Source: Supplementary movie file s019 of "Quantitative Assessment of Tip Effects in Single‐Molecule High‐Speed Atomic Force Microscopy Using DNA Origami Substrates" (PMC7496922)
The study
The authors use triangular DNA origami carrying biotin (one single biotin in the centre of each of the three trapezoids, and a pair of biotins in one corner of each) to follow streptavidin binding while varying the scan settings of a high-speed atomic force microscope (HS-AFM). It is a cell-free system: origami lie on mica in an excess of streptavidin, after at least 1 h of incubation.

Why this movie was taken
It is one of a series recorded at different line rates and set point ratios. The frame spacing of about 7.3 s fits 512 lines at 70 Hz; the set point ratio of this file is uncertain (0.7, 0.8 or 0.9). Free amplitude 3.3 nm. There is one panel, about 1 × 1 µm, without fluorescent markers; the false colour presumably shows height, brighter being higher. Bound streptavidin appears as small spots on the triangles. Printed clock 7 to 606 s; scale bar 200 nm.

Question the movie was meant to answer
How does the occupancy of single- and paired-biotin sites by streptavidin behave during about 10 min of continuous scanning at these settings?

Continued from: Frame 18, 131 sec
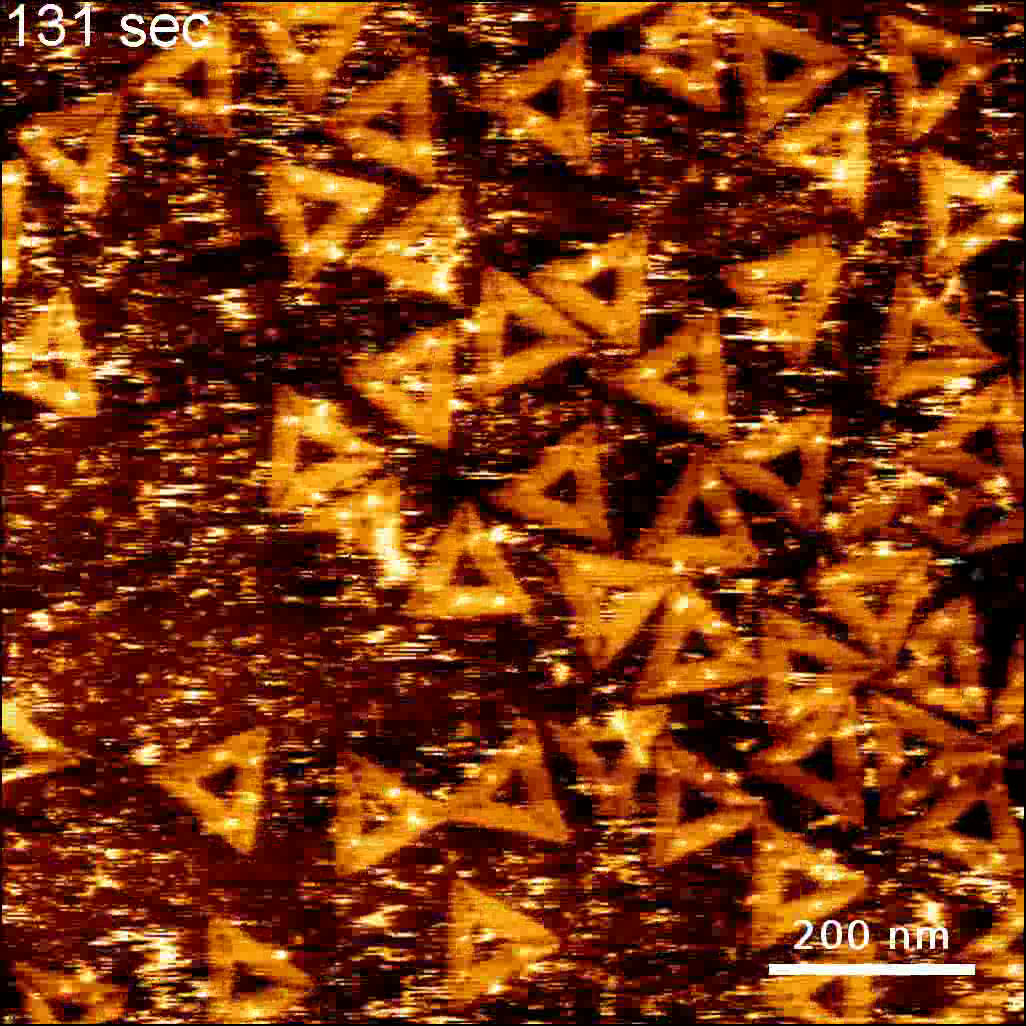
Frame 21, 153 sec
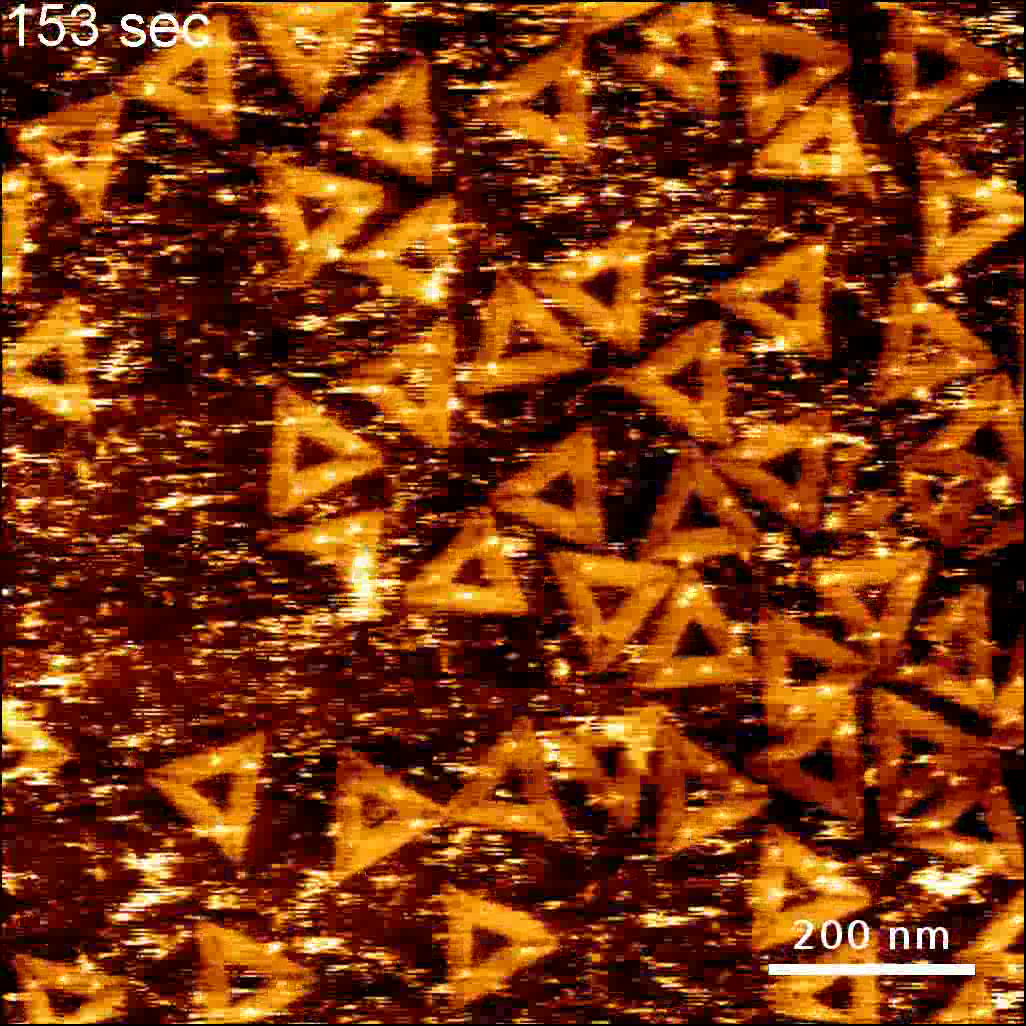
The damaged origami is resolving into a clearer structure, which strengthens the folding interpretation. Its tall part swings back upright by 138 s, while the flap lies almost level, at normal origami height, with a tapered end like a trapezoid corner. This shape persists through 153 s, so one trapezoid has probably settled on the mica while the rest stays folded, perhaps with protein attached.

Intact scaffolds keep slipping independently. The triangle in the upper right half completes most of its counterclockwise turn by 138 s and holds the new angle through 153 s; another near the upper edge also turns counterclockwise by 153 s. The triangle beside the folded origami tilts clockwise again in the last pass, as expected if its mica contacts break and re-form.

The bright material on the folded origami's upper-left neighbour clears by 146 s, leaving discrete spots on its arms. Loose protein had probably masked bound streptavidin there, so a vanished bright patch by itself is not evidence of biotin-site loss. Lone sites across the field stay mostly empty, while paired corners keep their spots.

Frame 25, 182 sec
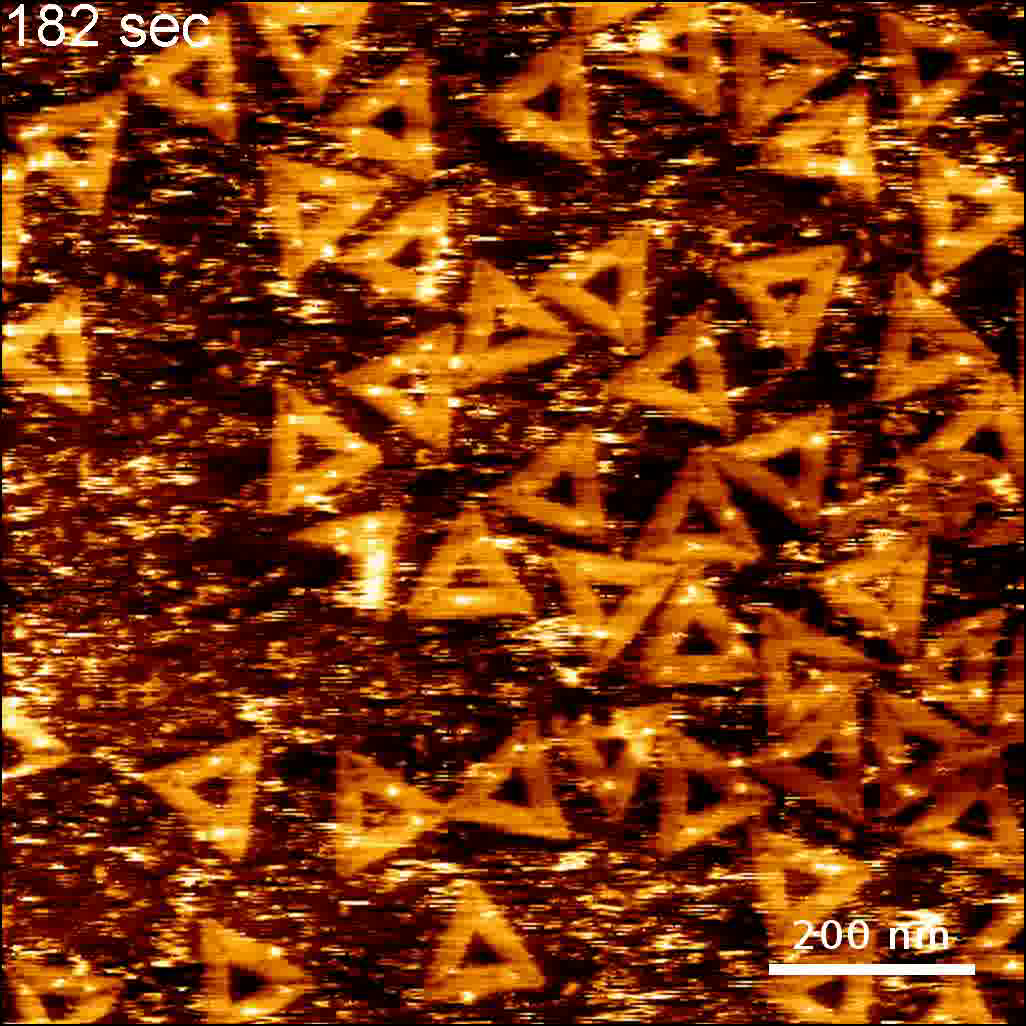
The scaffolds keep slipping on the mica, and bound streptavidin seems to travel with them. One origami in the upper right half holds its angle until 160 s, then turns clockwise by about 20° before 168 s and keeps the new pose. The isolated triangle near the bottom edge pointed sideways until 168 s and points upward by 182 s, mostly after one pass. Each rests between jumps, supporting abrupt failure and re-forming of DNA–mica contacts.

The folded origami keeps its hooked shape, but flap and tall part shift together by roughly 10–20 nm in the last pass. Their shared motion suggests one connected object and makes chance contact with a loose clump less likely.

On the isolated lower-left triangle, the upper-arm and lower-corner spots are detectable in every pass. The triangle beside the folded origami is losing protein one site at a time: the spot toward the right end of its base fades after 160 s and stays faint, while the one in the middle of the base is clear at 182 s. Such single-site losses, without loss of the scaffold, fit one biotin–streptavidin contact giving way.

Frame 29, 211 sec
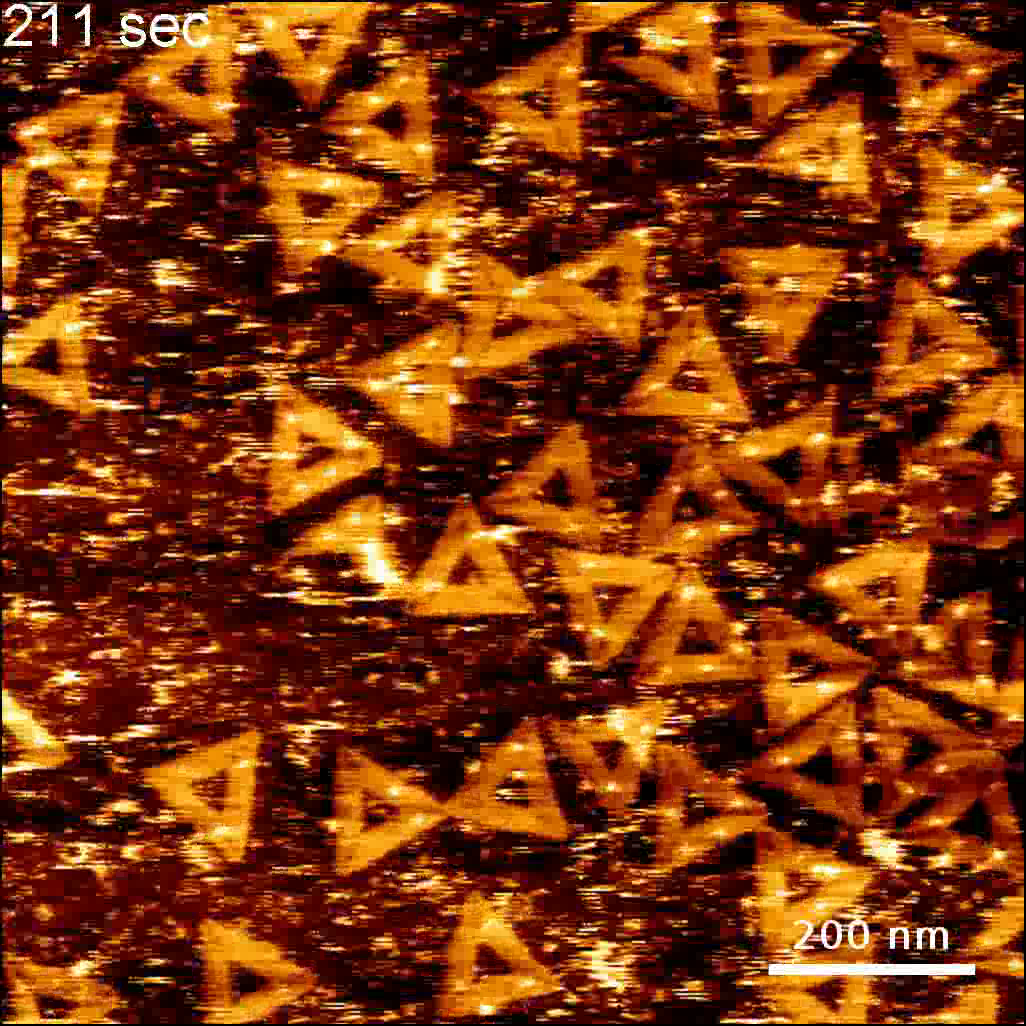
Two long-lived streptavidin molecules leave in this interval. The isolated lower-left triangle carried a spot in the middle of its upper arm in every pass from 80 to 182 s; it is gone at 190 s and stays gone. The mid-base spot beside the folded origami, present since 7 s, vanishes by 204 s. Both are lone-biotin positions, and neither scaffold leaves, so probably one protein–biotin bond broke each time under the tip. The blur over the lower-left triangle at 204 s came after its loss and does not explain it. Paired-corner spots, including that triangle's lower corner, remain.

The folded origami now turns as one body. It stays upright through 197 s, then by 204 s turns counterclockwise and holds that pose at 211 s: its flap tips downward while the foot of the tall part swings toward the intact triangle beside it. This favours one connected, loosely anchored object.

An origami in the upper right half, sideways until 190 s, turns counterclockwise by roughly 20° and then rests point-up. The triangle beside the folded one tilts clockwise around 197 s and is nearly level again at 211 s, as expected if its DNA–mica contacts slip and re-form.

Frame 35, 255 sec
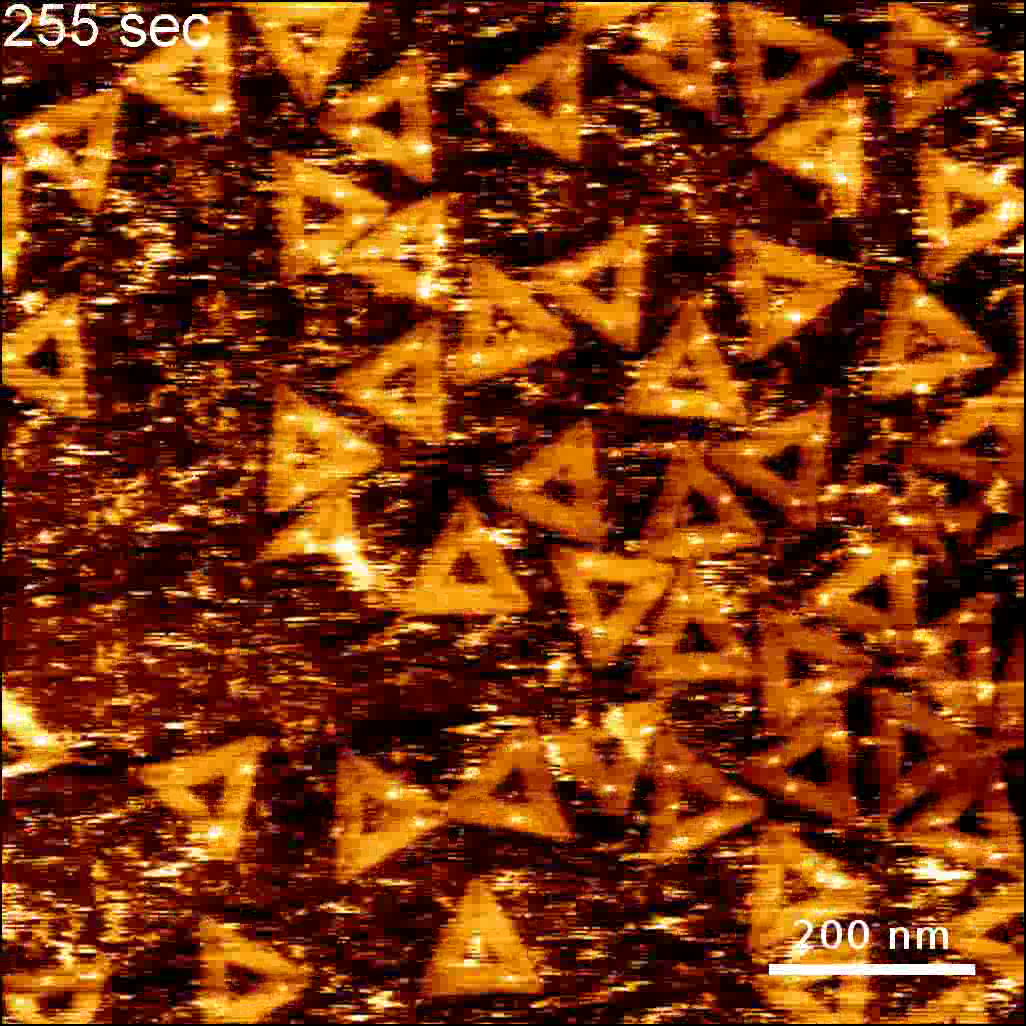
The scaffolds keep breaking and re-forming their mica contacts, sometimes returning to nearly the same pose. The isolated lower-left triangle swings clockwise by roughly 20° at 219 s, returns by 226 s, then rests until a smaller clockwise turn at 255 s. By contrast, the isolated triangle near the bottom edge turns clockwise until its base is level at 226 s and stays there. Probably some contacts act as pivots while others slip under the tip. In the upper right half, the inverted triangle rocks and ends turned clockwise, and one formerly touching pair near the centre is now separated.

The folded origami rocks but keeps its hook; its foot now stands clear of the intact neighbour, so their near-contact was not a lasting attachment.

Streptavidin remains on some sites through this motion: the triangle right of the lower-left one keeps two arm spots through the passes. Sites already emptied, such as the base of the triangle beside the folded origami, stay bare, so refilling is slow or rare there despite the mobile layer. Tall material clears from a triangle above the folded origami, exposing its opening and discrete spots, consistent with loose protein.

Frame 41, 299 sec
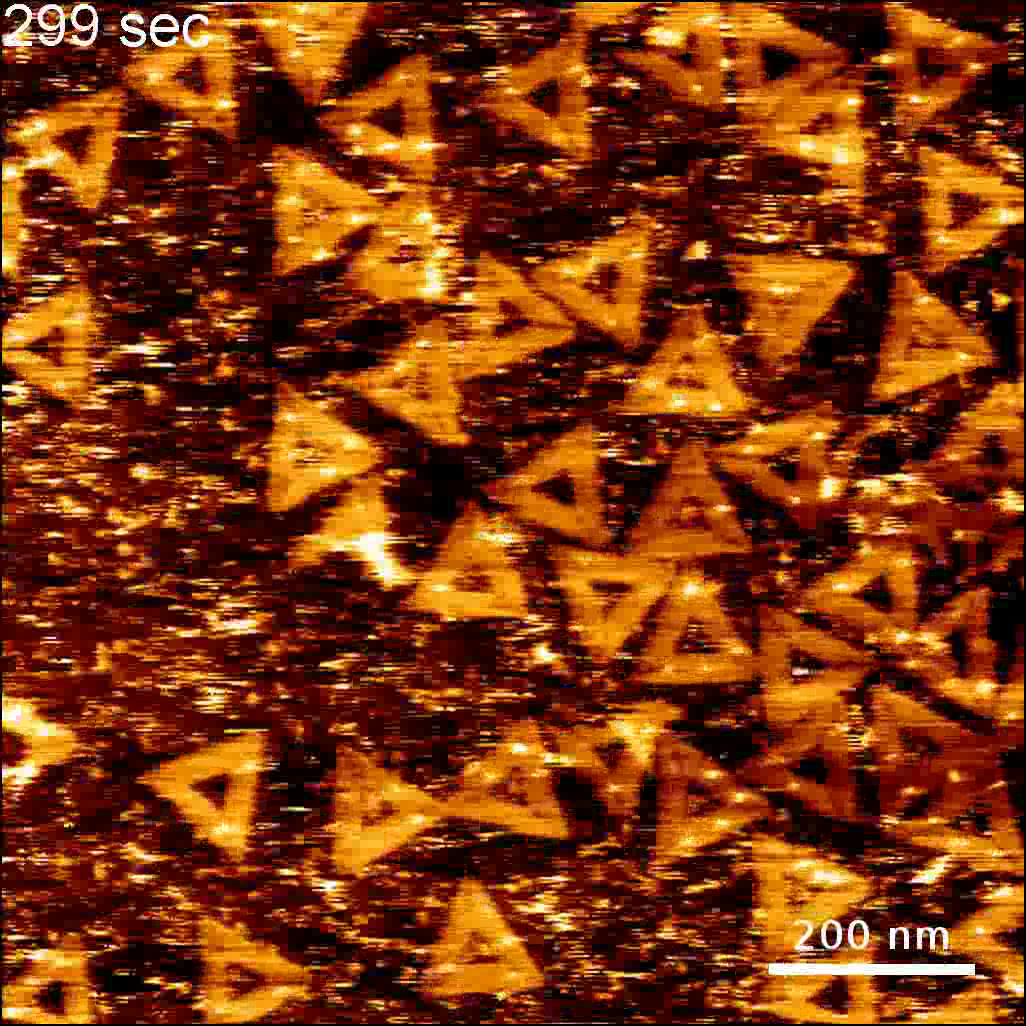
The folded origami pivots back and forth as one loosely anchored body. It keeps its pose through 277 s, swings clockwise by 285 s so that its tall part stands upright and its flap meets the upper-left neighbour, then returns by 299 s with its foot close to the intact triangle again. These contacts form and break readily, so crowding probably catches it only briefly without binding it.

Intact scaffolds also slip. The inverted triangle in the upper right half turns counterclockwise between 277 and 292 s, until its upper edge is level. Near the centre, one triangle turns counterclockwise and now touches the neighbour it stood clear of at 255 s.

Streptavidin persists mainly at paired corners: the folded origami's upper-left neighbour keeps its right-corner spot, and the isolated lower-left triangle its lower-corner spot, although the lone site on that triangle's upper arm remains empty. The triangle to its right keeps arm spots. The tall clump at the left edge now shows an opening, so it is probably a protein-covered origami.

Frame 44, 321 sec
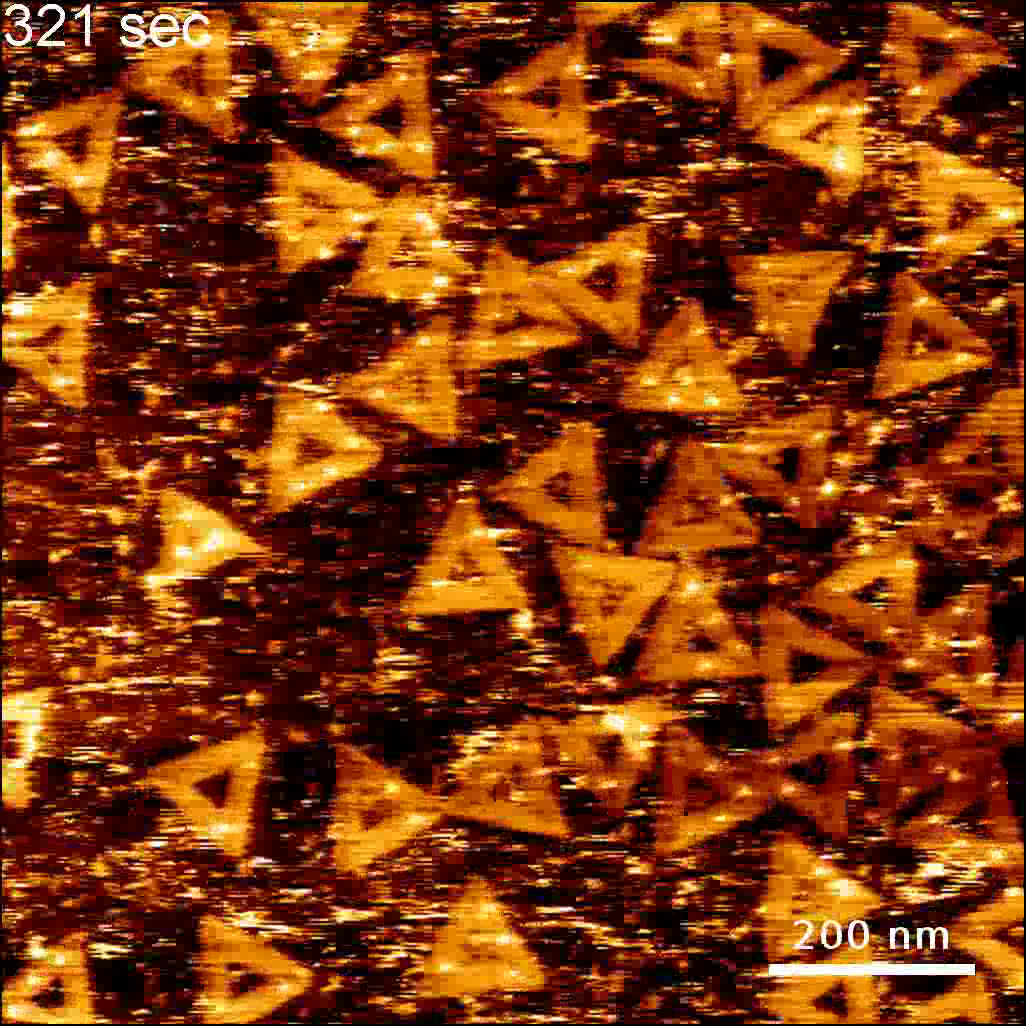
The folded origami loses all its old mica contacts, jumps about 150 nm to open mica and settles in a flatter shape. It holds its place through 307 s. The 314 s pass catches the switch: its tall foot is still beside the intact triangle, but its flap is cut off along one scan line, level with where a partial object ends at the new site. By 321 s the old site is empty and a nearly triangular body with a tall middle lies there. The matching cut favours one abrupt, probably tip-driven transfer over loss plus chance arrival of another origami. At roughly 14 ms per line, it took only a few lines. Most of the sheet has probably unfolded, with some folded DNA or protein remaining on top.

The protein-covered origami at the left edge also turns upright, hiding its opening.

Streptavidin stays at some sites on steadier scaffolds: the isolated lower-left triangle keeps its lower-corner spot and its right neighbour keeps its arm spots. Lone sites across the field are still mostly empty.

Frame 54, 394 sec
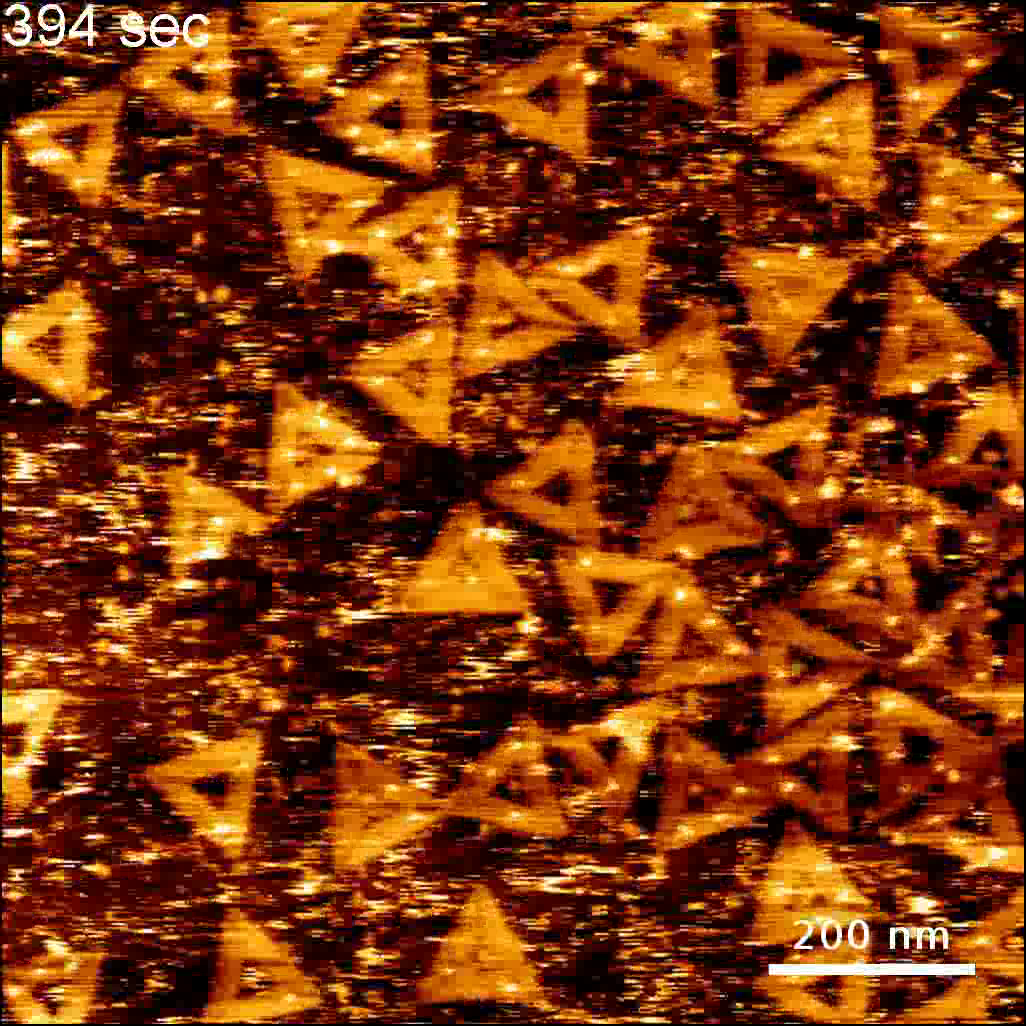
The relocated origami stays at its new site and flattens further, supporting the idea that one damaged scaffold is unfolding. Its tall body persists from 321 to 380 s while the outline rocks, but by 394 s most of it is at normal origami height, a near-complete triangle with tall material left mainly at its lower corner. The last folded DNA probably opened onto the mica, though loss of attached protein would lower it too.

Other scaffolds keep slipping. In the crowded upper-left pair, the lower triangle turns clockwise by roughly 20° between 343 and 380 s, in steps over several passes, so touching a neighbour does not lock it.

The central opening of the triangle that once adjoined the folded origami closes by about 350 s, rising nearly to arm height, while the isolated lower-left triangle keeps a deep opening. A difference between scaffolds in the same passes argues for protein lodging in some openings rather than a uniformly blunter tip. The tall patch near the apex of the first triangle has stayed on its flank since the start, so it is attached material, larger than one streptavidin, not a new arrival. Arm spots persist on the triangle right of the lower-left one.

